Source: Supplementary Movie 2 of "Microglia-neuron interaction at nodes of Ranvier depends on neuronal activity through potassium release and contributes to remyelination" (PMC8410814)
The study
The authors ask whether microglia, the resident immune cells of the central nervous system, meet axons at nodes of Ranvier (the short unmyelinated gaps along myelinated axons), and how this compares in healthy, demyelinated and remyelinating mouse tissue.

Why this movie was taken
It is the sham example for a set of one-hour movies comparing conditions. The dorsal spinal cord of a living, anaesthetised CX3CR1-GFP/Thy1-Nfasc186mCherry mouse was filmed by two-photon microscopy through a glass window, 7 days after an injection of saline (NaCl) without the demyelinating agent LPC. Microglia are green (GFP); nodes of Ranvier are red (Nfasc186mCherry). Single panel, one image stack every 10 min for 1 h (7 time points). The fields were chosen to have a microglia-node contact at the start; the white arrowhead marks the node being followed. The animal's breathing can affect image quality. Scale bar 10 µm.

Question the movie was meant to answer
How do the microglial cell and the marked node relate to each other in position over one hour in sham tissue?

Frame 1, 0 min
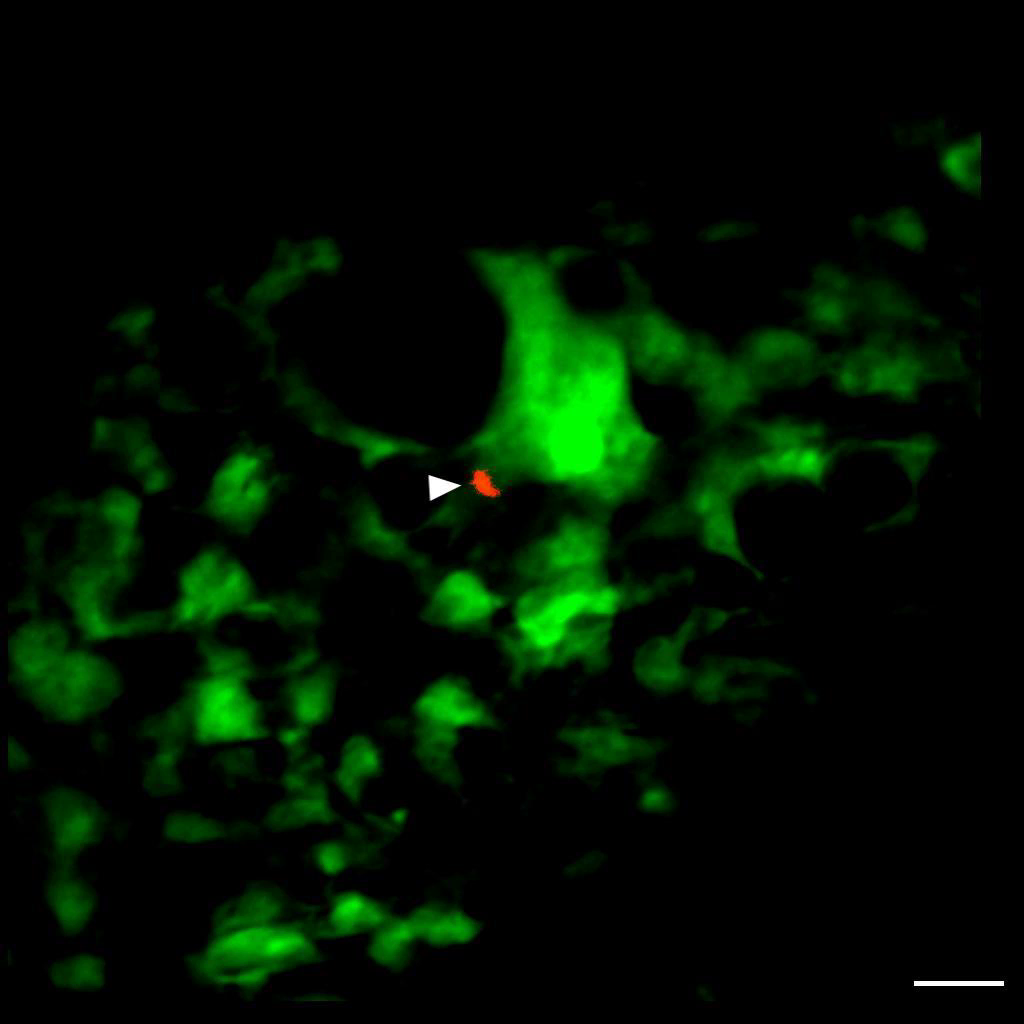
In this living spinal cord, a microglial cell sits beside a node of Ranvier, the short myelin-free gap where clustered sodium channels regenerate the action potential. Nfasc186-mCherry, a nodal adhesion molecule anchored to the axon's ankyrin G scaffold, marks the node; GFP from the Cx3cr1 locus fills microglia, though it also labels other macrophages. Elsewhere in the CNS, surveying microglia extend and retract fine processes within minutes while their cell bodies stay fairly still, whereas a node is fixed in its axon. Lasting apposition would therefore suggest that the microglial cell holds its position, perhaps through adhesion or signals from the active axon. The sham movie tests this without LPC demyelination.

At the start, the node, about 3 µm long, lies against the lower flank of a large, bright microglial cell, where its cytoplasm thins into a dim extension. The cell meets the node at its edge rather than engulfing it, although two-photon resolution cannot prove that the membranes touch. Many neighbouring GFP-positive cells look compact with short, thick processes, so some reactivity to surgery or saline injection is possible, but out-of-focus or weakly filled fine branches could be missed. The field was chosen for this contact, so only its persistence is informative.

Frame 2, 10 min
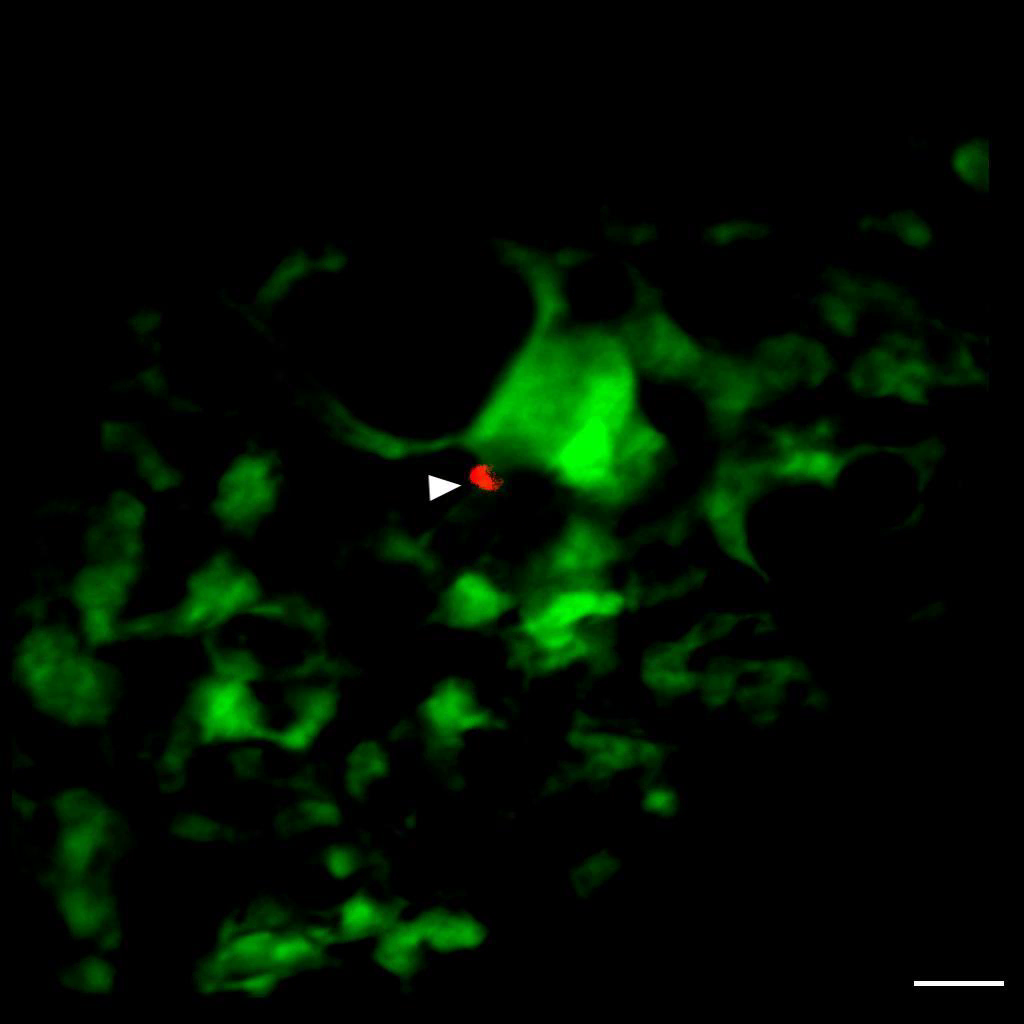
The microglial cell stays beside the node while the rest of its outline changes. Its broad upper arm has thinned from about 8 to 2 µm, and its node-facing flank now tapers to a sharp corner. This corner joins a slender process curving along a large unlabelled space, perhaps a blood vessel; the process already lay there at 0 min, cut off from the cell by a dim gap. The node now sits closer under the corner, having shifted about 2 µm relative to the cell body and just over 1 µm relative to other neighbours, so the contact is not rigidly fixed.

Actin-driven remodelling could reshape the arm this fast without moving the cell body. Neighbouring cells are about 15 to 30% dimmer, so a small focal shift from breathing could account for part of the thinning, but most keep their outlines, which suggests that some of the change is local to this cell. The dim GFP extension beyond the node has faded too, leaving the contact mainly on the cell-body side. One interval of persistence fits a stable apposition, but does not show whether adhesion or simple immobility of the cell body maintains it.

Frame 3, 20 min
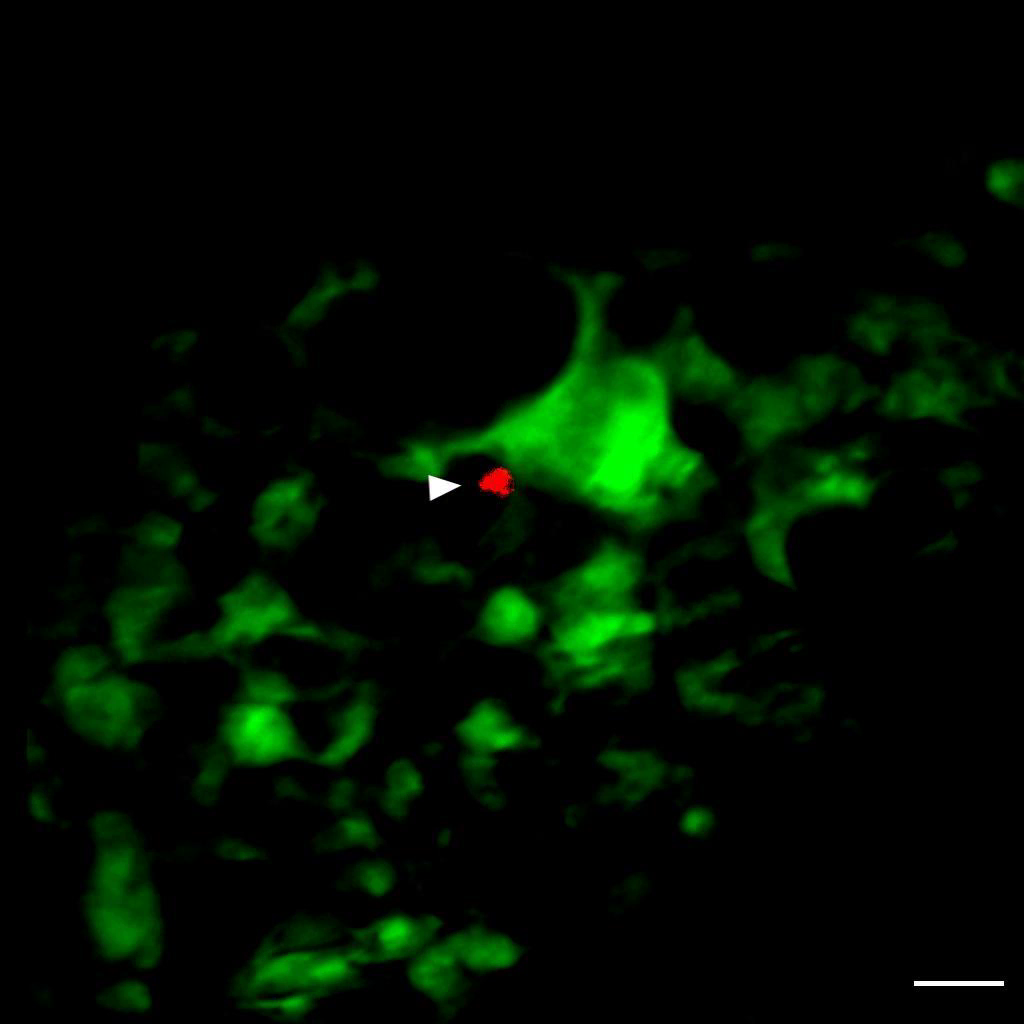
The microglial cell stays apposed to the node, but a different part of it now does so. Its node-facing flank is broader and brighter beneath the tapered corner, and the root of the process has thickened. The swelling partway along the process is fuller but has hardly moved relative to the cell, while the stretch beyond it has nearly faded. Flank and process now arch over the node, forming a shallow pocket that does not enclose it.

The node lies roughly 3 µm from its former place relative to the tissue, displaced toward the process root. The cell and its neighbours kept their mutual spacing to within about 0.5 µm, so the offset is particular to the node and does not look like general stretching of the tissue. A node is unlikely to slide along its axon this fast; a tilt between depths, or local movement of the axon, is more plausible. Actin-driven spreading probably contributes to the new flank, although a focal change could also reveal it and hide the distal process. Apposition surviving this offset fits local adjustment by the cell, but does not demonstrate adhesion.

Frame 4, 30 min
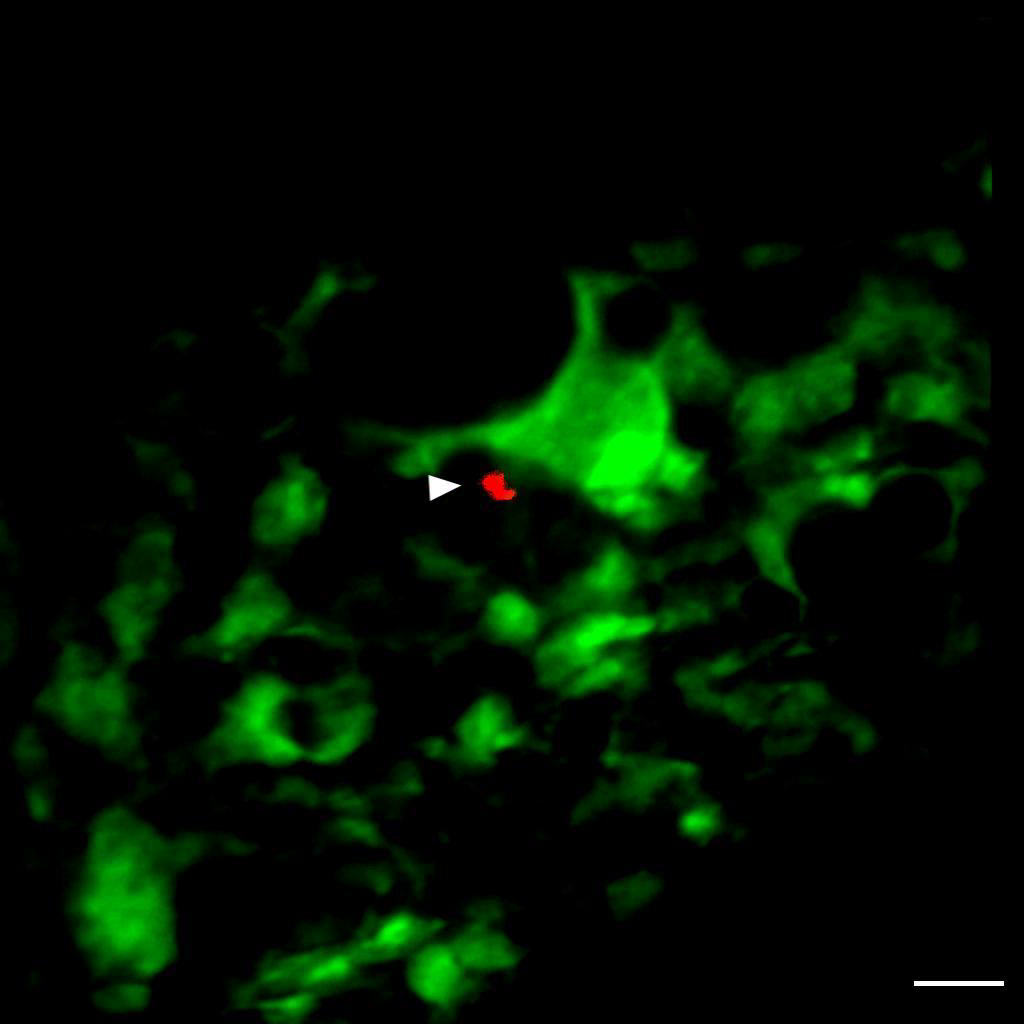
The microglial cell keeps its contact with the node for a third interval while its processes continue to change. The node shifts only about 0.5 µm and still lies under the flank, whose margin beside it now looks thinner and dimmer, so the contact is an edge rather than a deepening pocket. The process arching past the node now forks into a short stub and a fine tip reaching roughly 4 µm farther out. Actin-driven extension could easily cover that distance in 10 min. The upper arm also has a side branch bordering a round unlabelled space, perhaps another cell or a vessel.

Fine processes and fuller cell outlines appear across the field too, including the pair of GFP-positive profiles that now nearly encircles a dark gap. A focal change therefore probably contributes, and the distal fading at 20 min may not have been true retraction. The cell body and node remain the stable pair, with remodelling mostly at the periphery.

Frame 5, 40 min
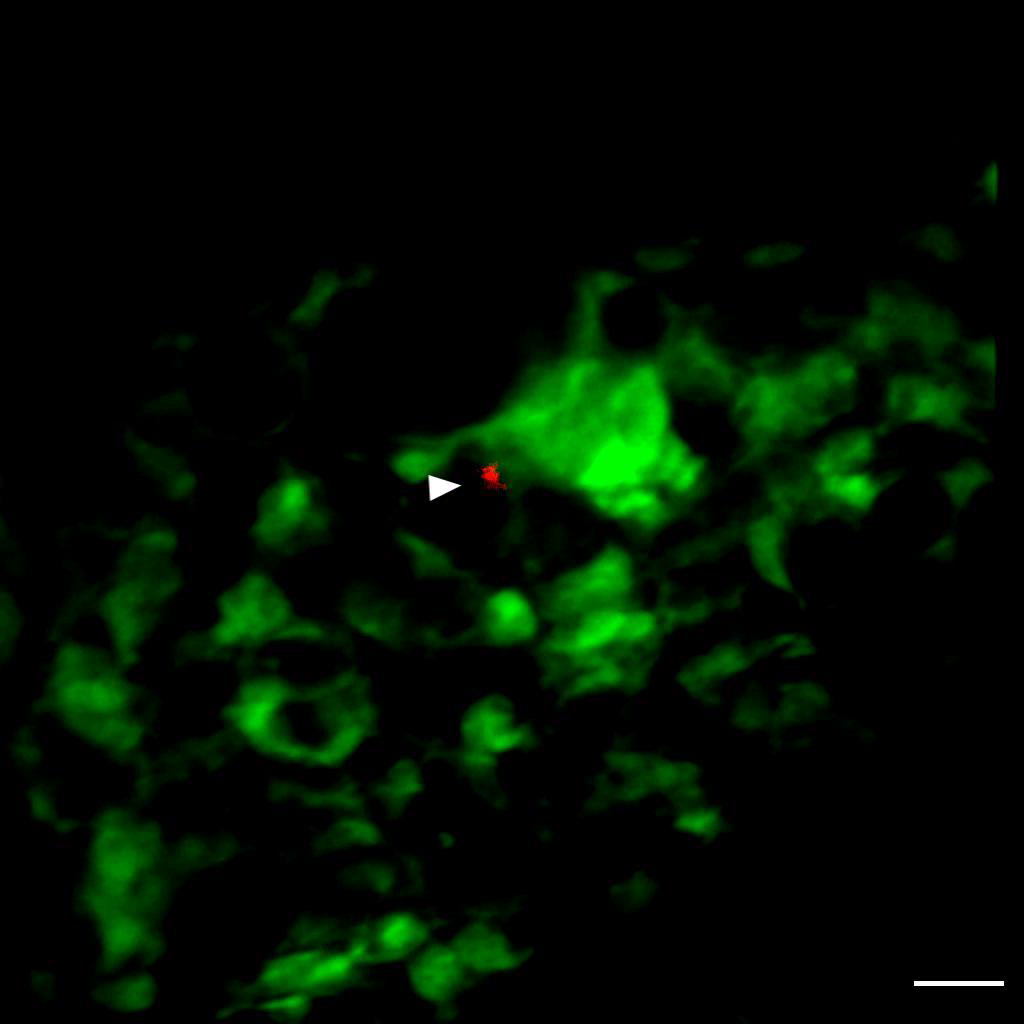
The microglial cell is still apposed to the node at 40 min, a fourth interval, while its far process loses reach again. The node has moved about 1 µm toward the cell and now sits just under the root of the process, beside the flank. It looks smaller and grainier, with less than half its previous visible area, more likely from depth or noise than from loss of the Nfasc186 scaffold: even after its gene and ankyrin G's are deleted, Nfasc186 takes weeks to leave nodes (PMC6021167).

The fine distal tip is gone, leaving a rounded swelling on a thin stalk in the same place as at 20 min, whereas the cell body is broader on its upper side. A surveying microglial tip could extend and retract this quickly, but the fine rim around a large unlabelled space elsewhere has faded too, so a returning depth offset probably contributes. The two GFP-positive profiles around the dark gap, which have met thinly along its lower edge since 10 min, now share a thicker band there, so they may be one cell curving around an unlabelled structure; better sectioning could equally thicken that join.

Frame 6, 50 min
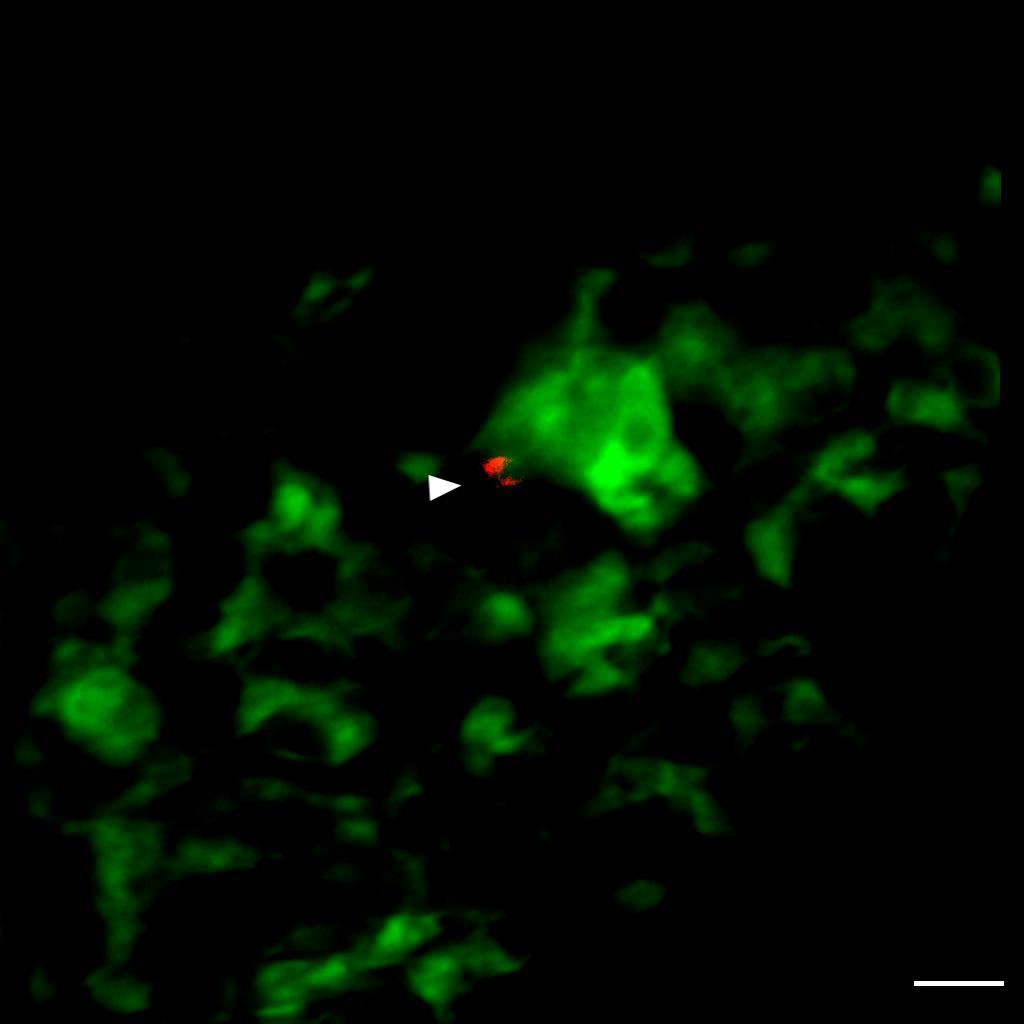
The microglial cell keeps its contact with the node through a fifth interval, although the process that arched past the node no longer joins it visibly. The thin stalk has disappeared, leaving the distal swelling as a dim, isolated patch in nearly the same place. Had the whole process retracted, the swelling should have moved toward the cell, so the stalk more likely thinned or left the imaged depth. Contact therefore does not seem to depend on that process, because the node, about 1 µm closer, now abuts the tapered corner of the cell body itself.

The node looks larger and brighter again, with a second small patch, which supports depth or noise rather than scaffold loss at 40 min. Elsewhere, the lower edge joining the GFP-positive pair has faded, while other cells now appear to border a new dark gap. Such widespread changes suggest another focal shift, perhaps mixed with real remodelling, so the small approach need not be active movement.

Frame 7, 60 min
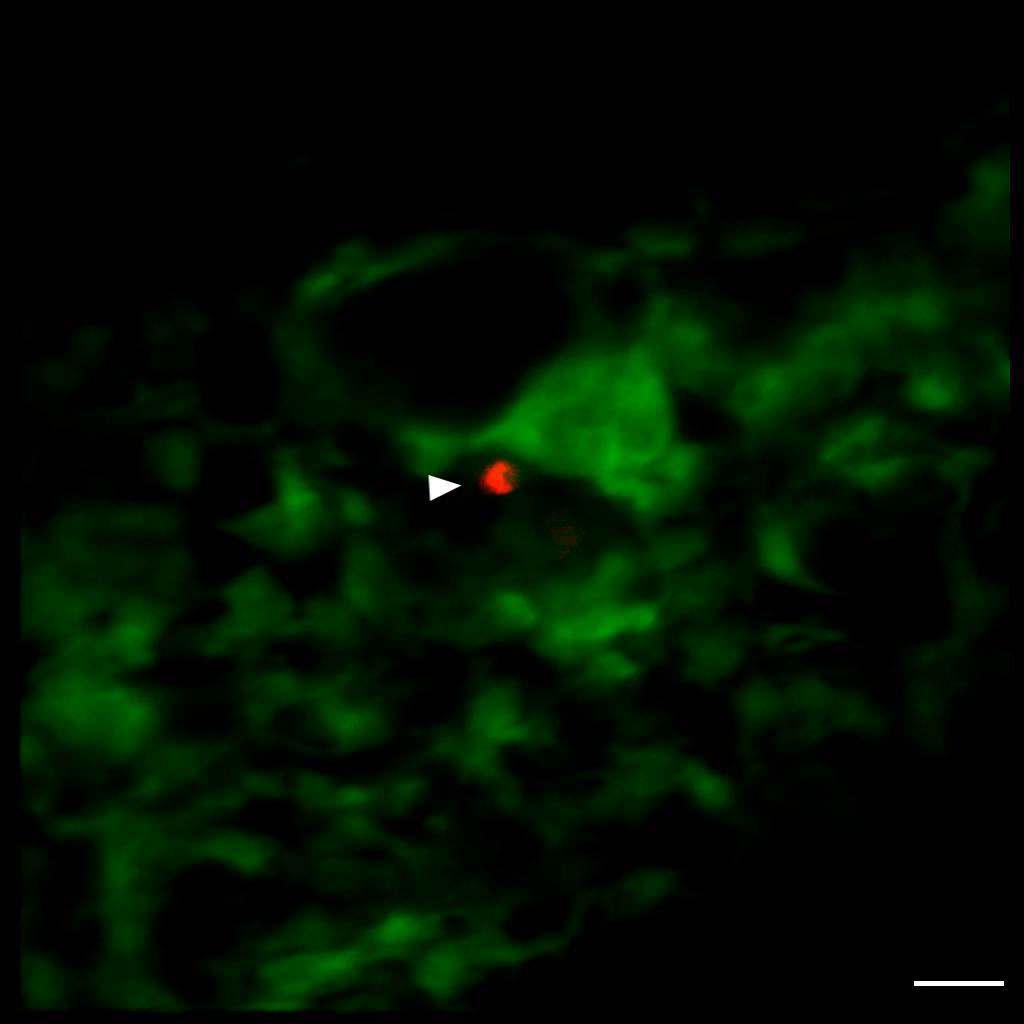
The microglial cell ends the hour still beside the node, and its process once again arches over it. The process runs unbroken from the tapered corner to the swelling, which has stayed in place. This supports the 50 min reading that the stalk was out of view or too thin to see, since a retracted process would have had to regrow to the same spot. The node, now compact and round, sits under the arch about 1 µm from its last position. A dim strip of about 1 µm separates it from the brighter cytoplasm, no wider than at most earlier times, so it is no sign of detachment.

The cell's upper flank and process border the large unlabelled space, about 28 µm wide, now rimmed almost all round by faint GFP and probably a vessel. Bright cells are dimmer and outlines more blurred, and a faint second patch of Nfasc186-mCherry, perhaps another node, appears about 9 µm away beneath the cell. A depth or breathing shift therefore probably explains much of this change. Apposition was present at all seven time points while the visible processes varied, but 10 min sampling could miss brief separations, and adhesion remains untested.

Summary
Microglia can survey by remodelling processes around a fairly still cell body, while a node of Ranvier is fixed in its axon by an ankyrin-anchored scaffold. Here a large GFP-positive cell stayed beside one Nfasc186-mCherry node for an hour. At 0 min the node lay against the cell's lower flank. By 20 min the node had become offset by 4 to 5 µm from the cell and its neighbours, about 3 µm of it in the second interval. The neighbours kept their spacing, so depth tilt or local axon movement is more likely than general tissue stretching. A broader flank and an arching process still met the node. At 30 min the process appeared forked and longer. At 50 min its stalk vanished, leaving an isolated swelling while the node abutted the cell corner. At 60 min the process looked continuous again. Its swelling had kept its place relative to the cell from the start, so retraction and precise regrowth are unlikely. Actin-driven remodelling probably contributes to the outline changes, including the early thinning of the upper arm, but widespread dimming and reappearing rims show that focal shifts account for much of them.

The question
In sham tissue, this microglial cell and node remained apposed at all seven time points, including 0, 20, 30, 50 and 60 min shown again here. The contact was not geometrically fixed: it shifted from the lower flank toward the tapered corner and root of the process, mostly by 20 min, and then varied by only about 1 µm per interval. The companion LPC movie differs, with contact marked as lost from 30 min. The movie answers clearly that the pair stayed neighbours within optical resolution, but only partly whether contact was continuous. The dim strip between node and brighter cytoplasm, 10 min sampling and depth shifts leave membrane contact unproven. One node, chosen for contact, cannot show how common or actively maintained this is; in another in vivo study of mouse spinal cord, microglial processes contacted 72% of nodes but only 17% kept contact for the hour (PMC9005710).

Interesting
First, the cell borders a large unlabelled space, rimmed by faint GFP most completely at 0, 10 and 60 min. If this is a vessel, the cell could be a perivascular macrophage or vessel-associated microglia, since Cx3cr1 marks microglia and some perivascular macrophages (PMC9712536). I am moderately confident about the vessel and unsure of the cell's identity. An intravascular dye, with P2RY12 and CD206 staining, would test this.

Second, many GFP-positive cells look compact with short, thick processes, suggesting a response to surgery or saline; window surgery alone can activate spinal microglia (PMC9005710). Confidence is low to moderate because faint branches may be missed. Uninjected windowed mice, deeper stacks and staining for reactive markers would help.

Third, GFP-positive profiles curve around dark gaps several micrometres wide; one pair does so from 10 to 50 min, most completely at 40 min. Microglia could be wrapping axons, other cells or capillaries, or engulfing debris. The curvature is clear, but its function is a guess, as unrelated cells may merely overlap. Myelin, nuclear and vessel labels, followed by correlative electron microscopy, could identify the contents.

